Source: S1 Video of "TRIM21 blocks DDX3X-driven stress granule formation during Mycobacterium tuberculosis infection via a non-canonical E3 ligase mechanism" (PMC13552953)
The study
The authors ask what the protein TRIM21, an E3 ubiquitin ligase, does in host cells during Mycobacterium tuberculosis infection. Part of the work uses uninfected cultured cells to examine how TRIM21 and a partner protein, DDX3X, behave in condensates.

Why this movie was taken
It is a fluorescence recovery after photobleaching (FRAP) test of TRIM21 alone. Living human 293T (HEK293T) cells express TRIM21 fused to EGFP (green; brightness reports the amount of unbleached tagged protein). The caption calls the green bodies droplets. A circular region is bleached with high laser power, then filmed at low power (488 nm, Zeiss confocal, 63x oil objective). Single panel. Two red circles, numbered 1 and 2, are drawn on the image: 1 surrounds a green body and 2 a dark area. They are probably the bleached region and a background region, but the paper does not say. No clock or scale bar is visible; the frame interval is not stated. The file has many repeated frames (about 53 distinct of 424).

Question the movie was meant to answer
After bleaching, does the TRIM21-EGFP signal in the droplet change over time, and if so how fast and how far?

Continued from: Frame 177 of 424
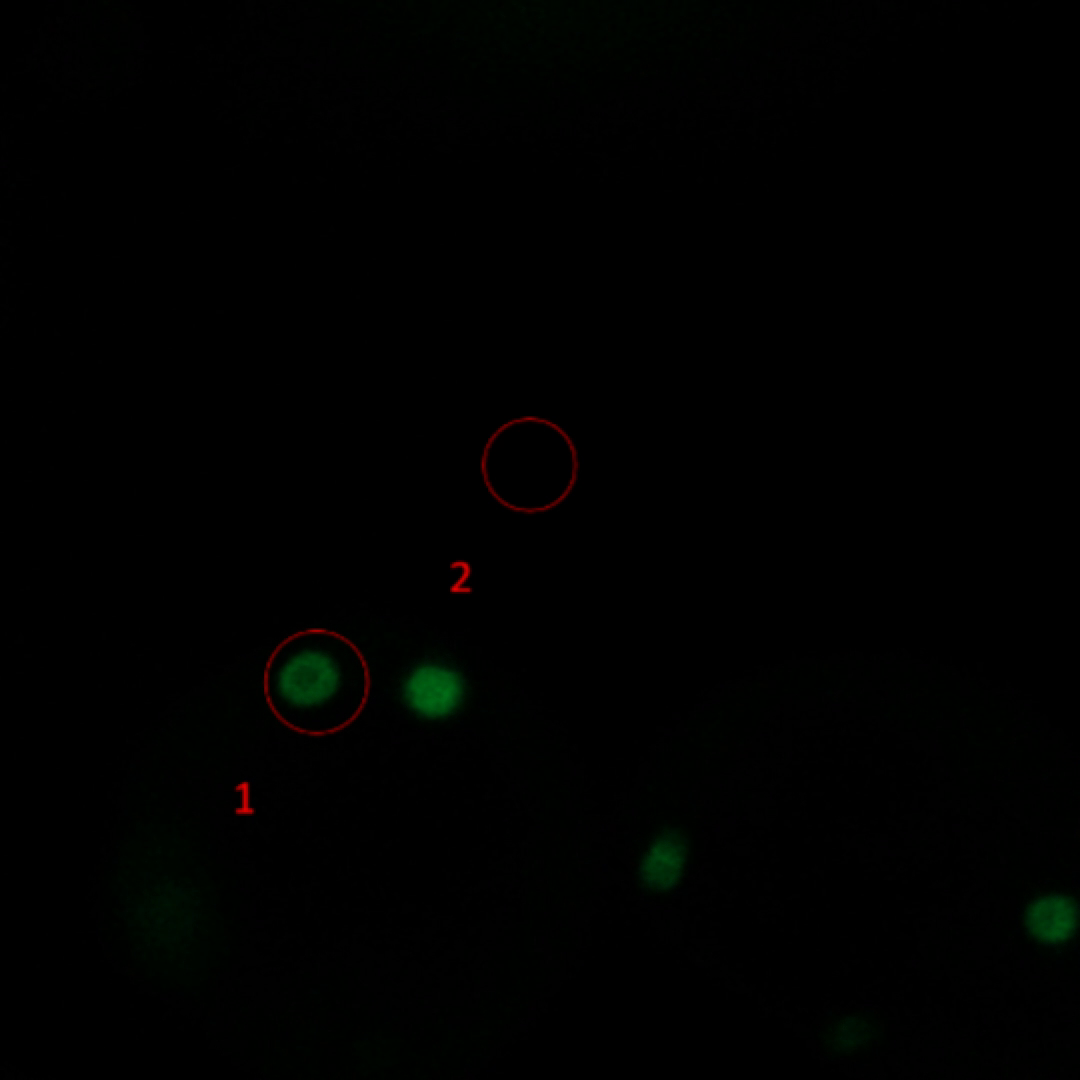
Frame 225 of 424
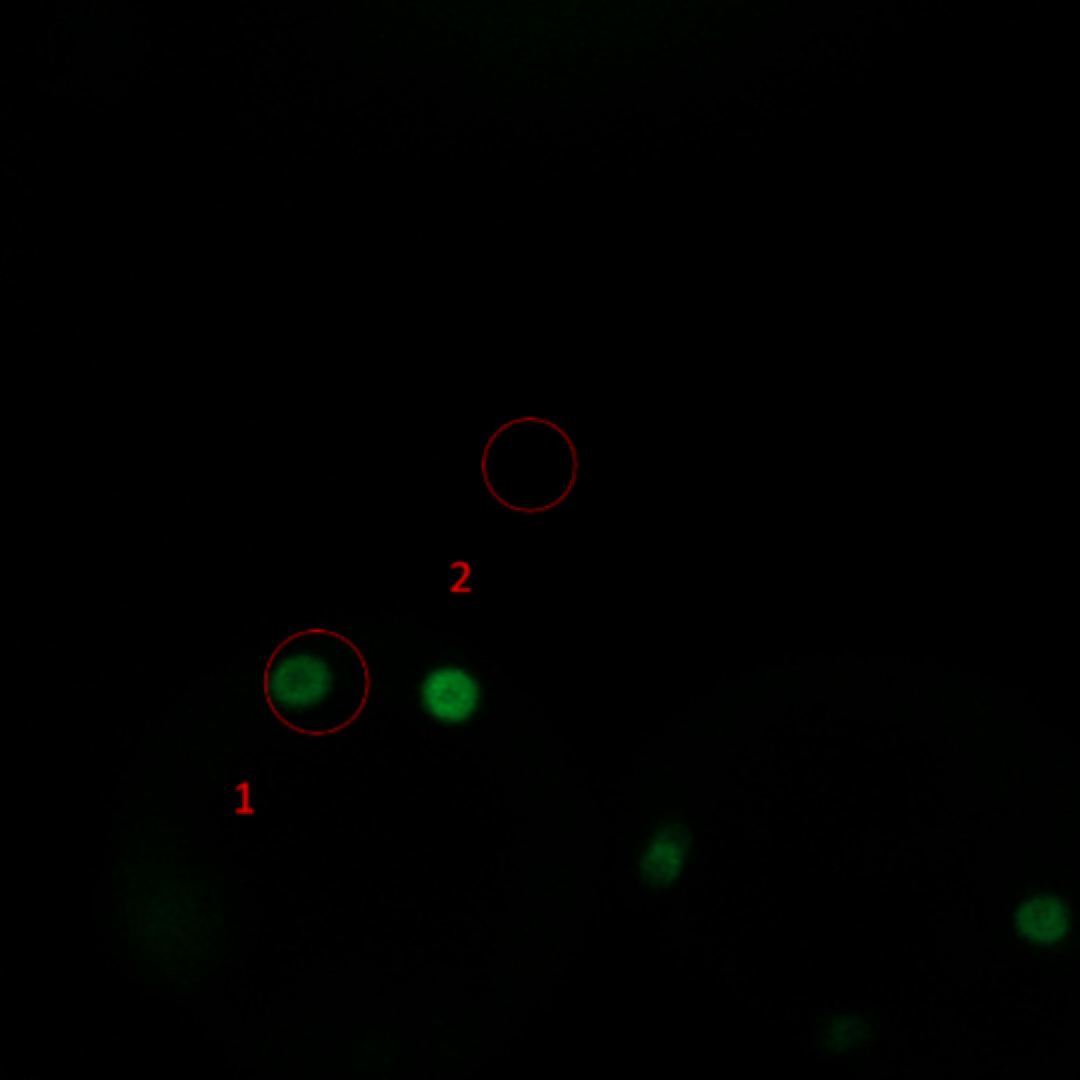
The bleached droplet gains no clear TRIM21-EGFP over this interval and ends about as bright as it began, or slightly dimmer, so net recovery has stalled well below its neighbour. This fits the shared pool nearing balance, a fraction of TRIM21 that exchanges very slowly, or a gain hidden by the droplet shifting out of focus.

The unbleached neighbour becomes brighter and sharper-edged, probably because it moves into the focal plane. Its possible dimming in my last note was therefore more likely focus than loss of TRIM21 to the pool, and comparing the two droplets' brightness now exaggerates the shortfall. In focus, the neighbour also shows a small dim centre. Since it was never bleached, this supports a TRIM21-poor core as part of these bodies' structure, rather than slow inward mixing alone.

The two droplets now move apart in opposite directions, so they are carried separately within the cytoplasm, not by stage drift, and have not fused.

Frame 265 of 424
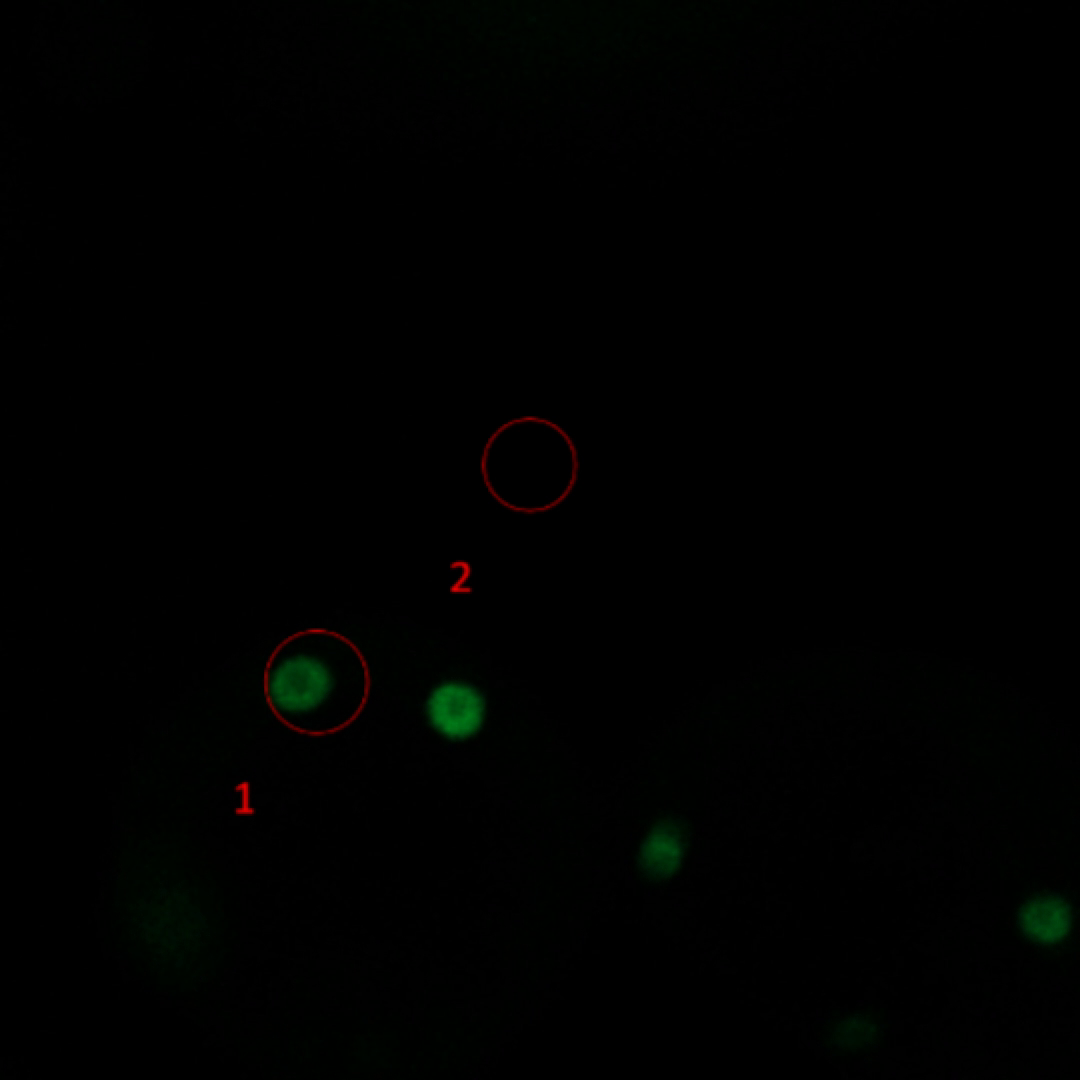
The bleached droplet holds a partly recovered level of TRIM21-EGFP and gains only a few percent of its starting brightness over this interval, barely above the flicker; it remains dimmer than its neighbour. Since little net gain has appeared over the last few intervals, a very slow late phase approaching a plateau is more plausible. Molecules may still be exchanging: once fluorescent and bleached copies leave and enter in similar proportions, the signal stops rising. But droplets in full balance with one pool should settle at the same fraction of their starting brightness, and the neighbour is still about as bright as at the start. A depleted pool alone is therefore unlikely to explain the shortfall; some TRIM21 in these bodies probably exchanges very slowly.

The unbleached neighbour now shows its dim centre more clearly, ringed by a brighter shell that persists as it moves farther away. This strengthens the case for a TRIM21-poor core, perhaps occupied by other material, although focus affects how distinct it looks. A similar core in the bleached droplet need not mean that incoming TRIM21 is stuck at its rim.

The droplets remain separate and keep their size, so neither fusion nor obvious growth accounts for the recovered signal.

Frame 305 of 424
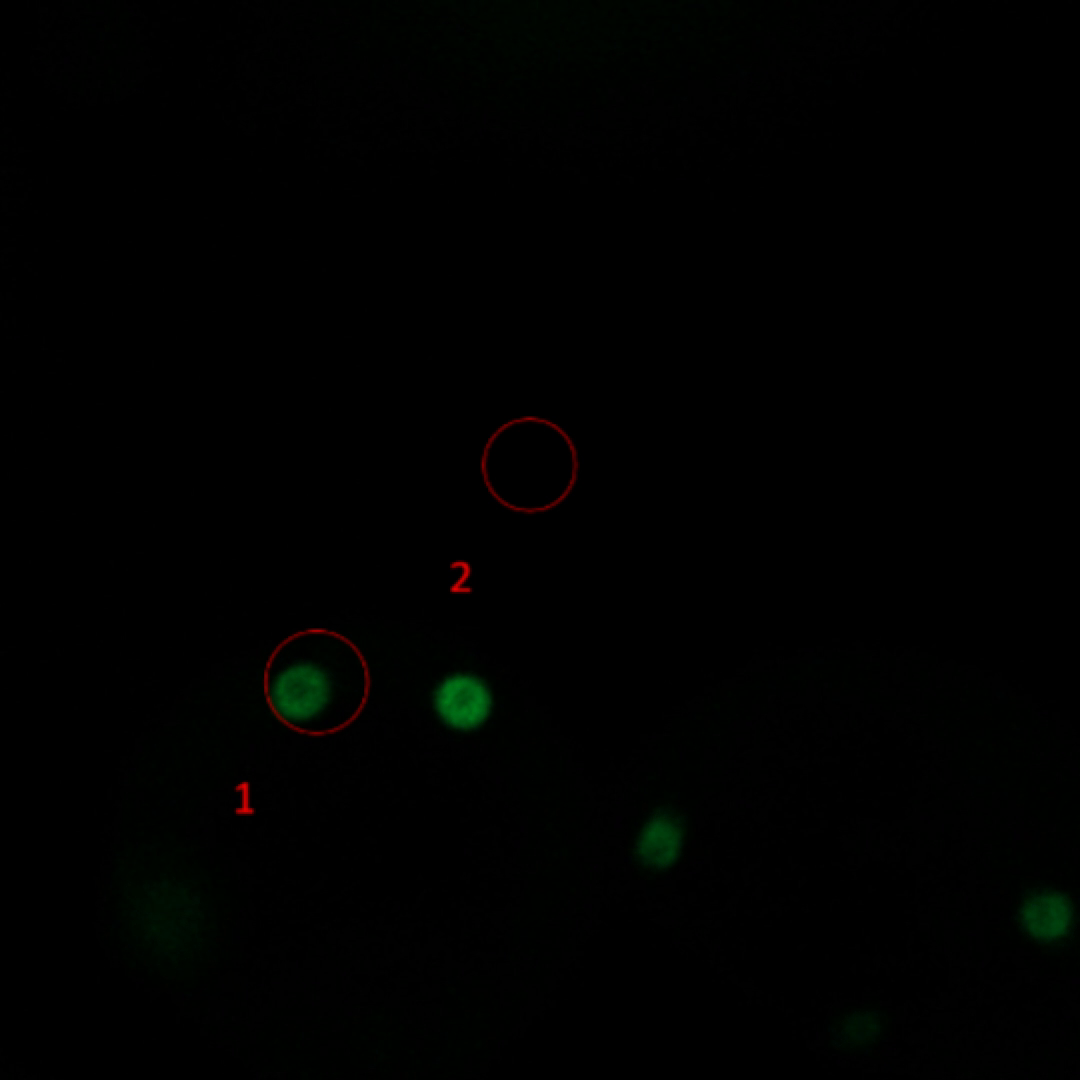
The bleached droplet still holds its partly recovered TRIM21-EGFP without clear net gain, at about three fifths of its starting level and dimmer than its neighbour. The plateau reading is therefore firmer, although slow entry of fluorescent TRIM21 offset by imaging fade would look the same. The steady level alone cannot separate immobile TRIM21 from a depleted fluorescent pool, but the neighbour, still near its own starting brightness, has not faded to match. That favours a slowly exchanging fraction in both droplets.

The dim centre stays visible in both droplets even as they shift in opposite directions, and the unbleached droplet at the field edge shows one too. A TRIM21-poor core thus looks like a common feature of these bodies, probably from another component or a less dense interior; a single optical plane cannot tell which.

The elongated body now looks more like one compact body with a dim middle. Its earlier two lobes may have been a tilted or partly out-of-focus view of this structure, so I trust my overlapping-droplets or slow-coalescence reading less. I see no fusion.

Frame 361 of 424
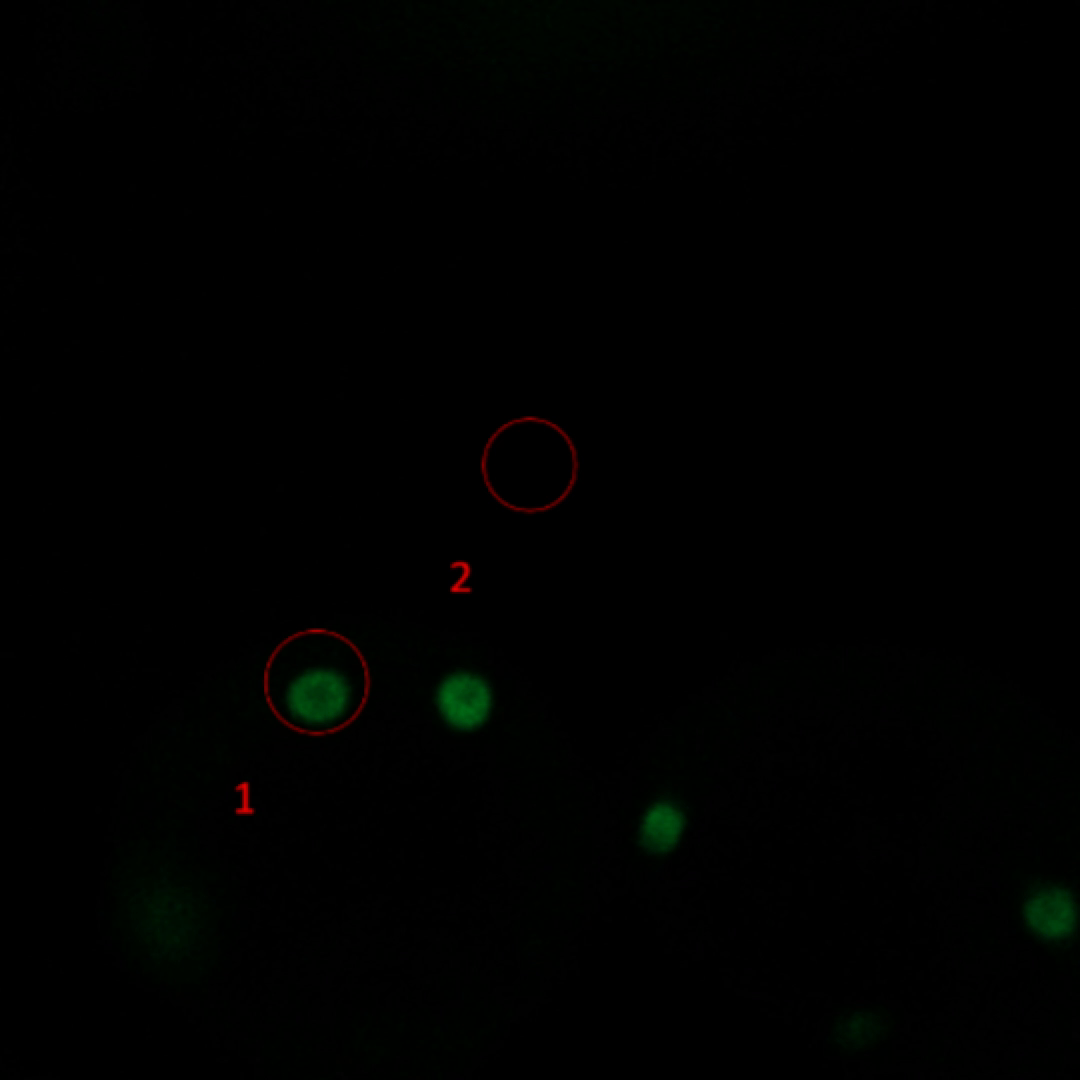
The bleached droplet keeps its partly recovered TRIM21-EGFP: it brightens slightly early in the interval, then falls back, with no net gain. The gap with its neighbour does narrow, but because the neighbour dims by about 15%. Focus is the likeliest cause, since the elongated body in the next cell brightens at the same time; some loss of fluorescent TRIM21 to the shared pool is possible and would show as dimming that lasts. I would keep the reading of a plateau or a very slow late phase.

The droplet drifts back toward its neighbour, which hardly moves, so the cytoplasm still carries them separately, without fusion. After looking nearly round at the start of the interval, the droplet is again oval, about as much as before the bleach, with its long axis lying roughly along the ring of cytoplasm. A soft body squeezed between nucleus and cell edge could keep this shape, but so could a non-spherical solid body turning in the focal plane, so the outline does not settle its material state.

The dim centre persists in the bleached droplet and its neighbour, as a TRIM21-poor core would. The elongated body shifts and sharpens without dividing or merging, consistent with a single body changing focus or tilt.

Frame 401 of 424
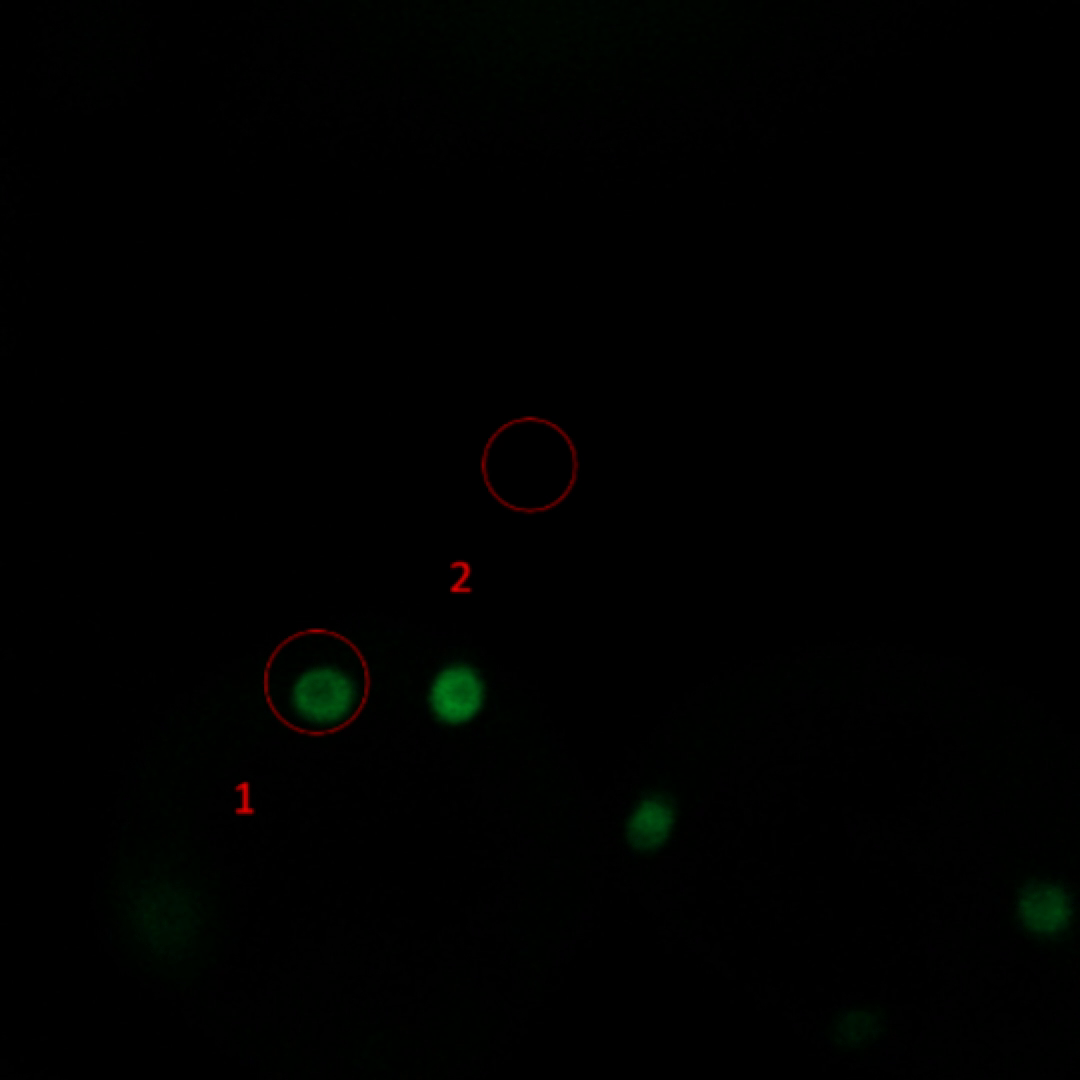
The bleached droplet keeps its partly recovered TRIM21-EGFP without clear net gain. Its unbleached neighbour stays dim at first and then brightens back to its starting level, so its earlier dimming was probably focus rather than lost TRIM21, and the narrowed gap has reopened. The long flat phase could reflect exchange near balance with a partly bleached pool, a slowly exchanging TRIM21 fraction, or both. Full balance would have brought the two droplets to the same fraction of their starting brightness. A modest loss from the neighbour could hide behind focus changes, but hardly one of about two fifths, so a slowly exchanging fraction is the better explanation for most of the shortfall.

The bleached droplet stays oval throughout, while the neighbour also becomes oval for a while, its long axis roughly across that of the bleached droplet, before partly rounding. Local squeezing of soft bodies or tilting of rigid ones could both do this, so it remains weak evidence for liquidity. The dim centre persists, as expected of a TRIM21-poor core.

The two droplets edge toward each other, still clearly separate, while the elongated body drifts the same way as the neighbour, after briefly looking brighter and more compact as if passing through focus. This looks like cytoplasmic movement, with no fusion to test whether the bodies can merge.

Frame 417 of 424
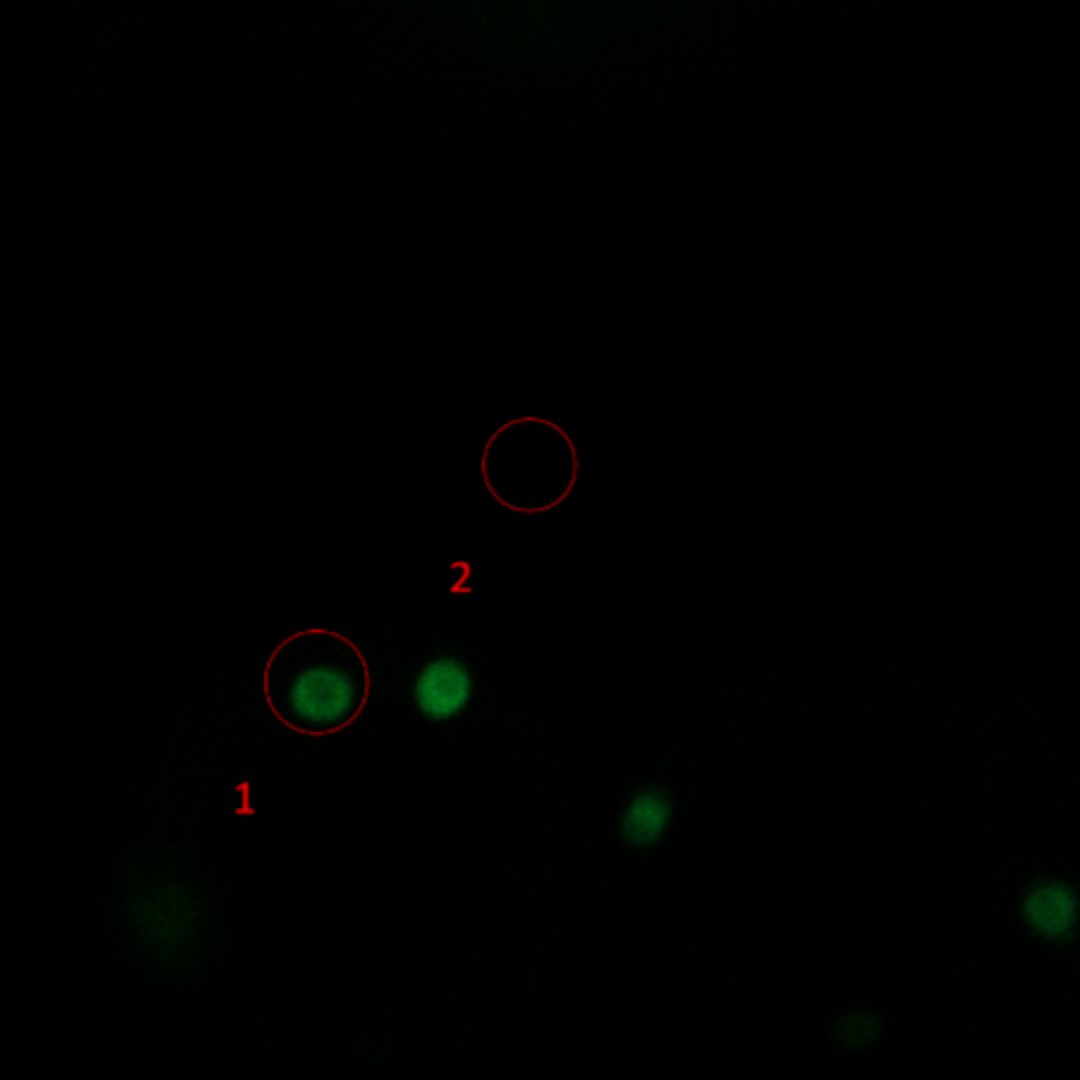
The bleached droplet ends close to where it has stayed for many intervals: refilled with fluorescent TRIM21-EGFP to about three fifths of its starting level, with no gain beyond flicker. Its unbleached neighbour dims slightly again, which fits focus rather than protein leaving. For the movie's question, TRIM21 does return, so at least part of it can exchange with the surrounding pool, but recovery is gradual and incomplete over this recording. Half of the regained signal was back about eight to ten acquired frames after the bleach, out of some fifty; without a frame interval this cannot be turned into seconds. The even filling from centre to rim suggests that TRIM21 able to exchange mixes through the interior at least as fast as it arrives, so supply or passage across the surface probably sets the pace. A half-droplet bleach would be needed to measure mixing directly.

The droplet is still oval. Both droplets keep a faintly dim centre.

The neighbour moves toward the bleached droplet, to the closest approach of the recording, yet more than a full droplet diameter still separates their edges in this plane. The elongated body drifts the same way as the neighbour, while the body at the field edge moves oppositely. This points to local movement in the cells rather than stage drift, and no droplets touch or fuse.

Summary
TRIM21-EGFP gathers in rounded bodies in these 293T cells, leaving little in the surrounding cytosol (frame 1). Faint haze shows two cells: the circle 1 droplet and its neighbour share one, the elongated and field-edge bodies lie in the next. By frame 17 the laser has destroyed about 90% of the fluorescence in the circle 1 droplet, and dimmed the haze of that cell. A faint remnant keeps the droplet's outline, so the protein probably stays in place, bleached. Fluorescent TRIM21 then returns gradually, to about a quarter of the starting level by frame 57 and half by frame 145. Growth and fusion do not account for the gain, so bleached copies are probably exchanging for fluorescent ones from the cytosol. From about frame 177 gain slows to a few percent more, and the signal ends near 60-65% (frame 417), if display brightness is linear.

The unbleached neighbour varies with focus but ends near its starting brightness. The droplets drift separately, approach and part without touching. A dim centre is present before bleaching and keeps the same depth throughout recovery, so it is probably structural rather than a front of slow inward mixing. Real time cannot be given because the frame interval is unknown.

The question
Largely answered, except in real time. The signal is lost by frame 17 and returns from about 9% to about 60% of its starting level. "How fast": half of the regained signal is back eight to ten acquired frames after the bleach (about frame 89), most of it before frame 177, with a slight further rise to about frame 325. "How far": incomplete. Some of the shortfall may come from a depleted pool, since the haze in this cell stays roughly a fifth dimmer. But a fully shared, balanced pool would have dimmed the neighbour to match, and it did not, so a slowly exchanging TRIM21 fraction is the likelier main cause. Inside the droplet, centre and rim fill in step, so entry rather than mixing probably limits the mobile part; whole-droplet bleaching cannot measure mixing directly. One droplet is shown. It drifts to the edge of circle 1 (frames 225-305), so measurement should track it.

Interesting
1. Dim centres appear in the bleached droplet (frames 1, 57, 177) and its unbleached neighbour (frame 265). TRIM21 may surround a core of another component. I am fairly confident the feature is real, as it precedes the bleach, but unsure of its cause. Z-stacks, super-resolution and staining for DDX3X, RNA or ubiquitin could test it.

2. The droplet fills evenly from a nearly empty cytosol; only its outermost edge is slightly ahead early (frame 57). Other work links even filling to supply or surface passage being slower than internal mixing (PMC11424094). I am moderately confident, because molecules entering above and below the plane blur the pattern. Half-droplet bleaching, which separates internal mixing from exchange (PMC9758202), would test it; bleaching a whole cell would reveal EGFP dark-state recovery or new synthesis.

3. The neighbour keeps its brightness while sharing a cell with the bleached droplet. A slowly exchanging fraction could hold its fluorescent copies just as it holds bleached ones in the other droplet. I am moderately confident, since focus could hide a modest loss. Repeatedly bleaching cytosol while watching both droplets would show how much each can lose. The two come no closer than about one droplet diameter apart, edge to edge, so this movie does not test whether they can fuse.

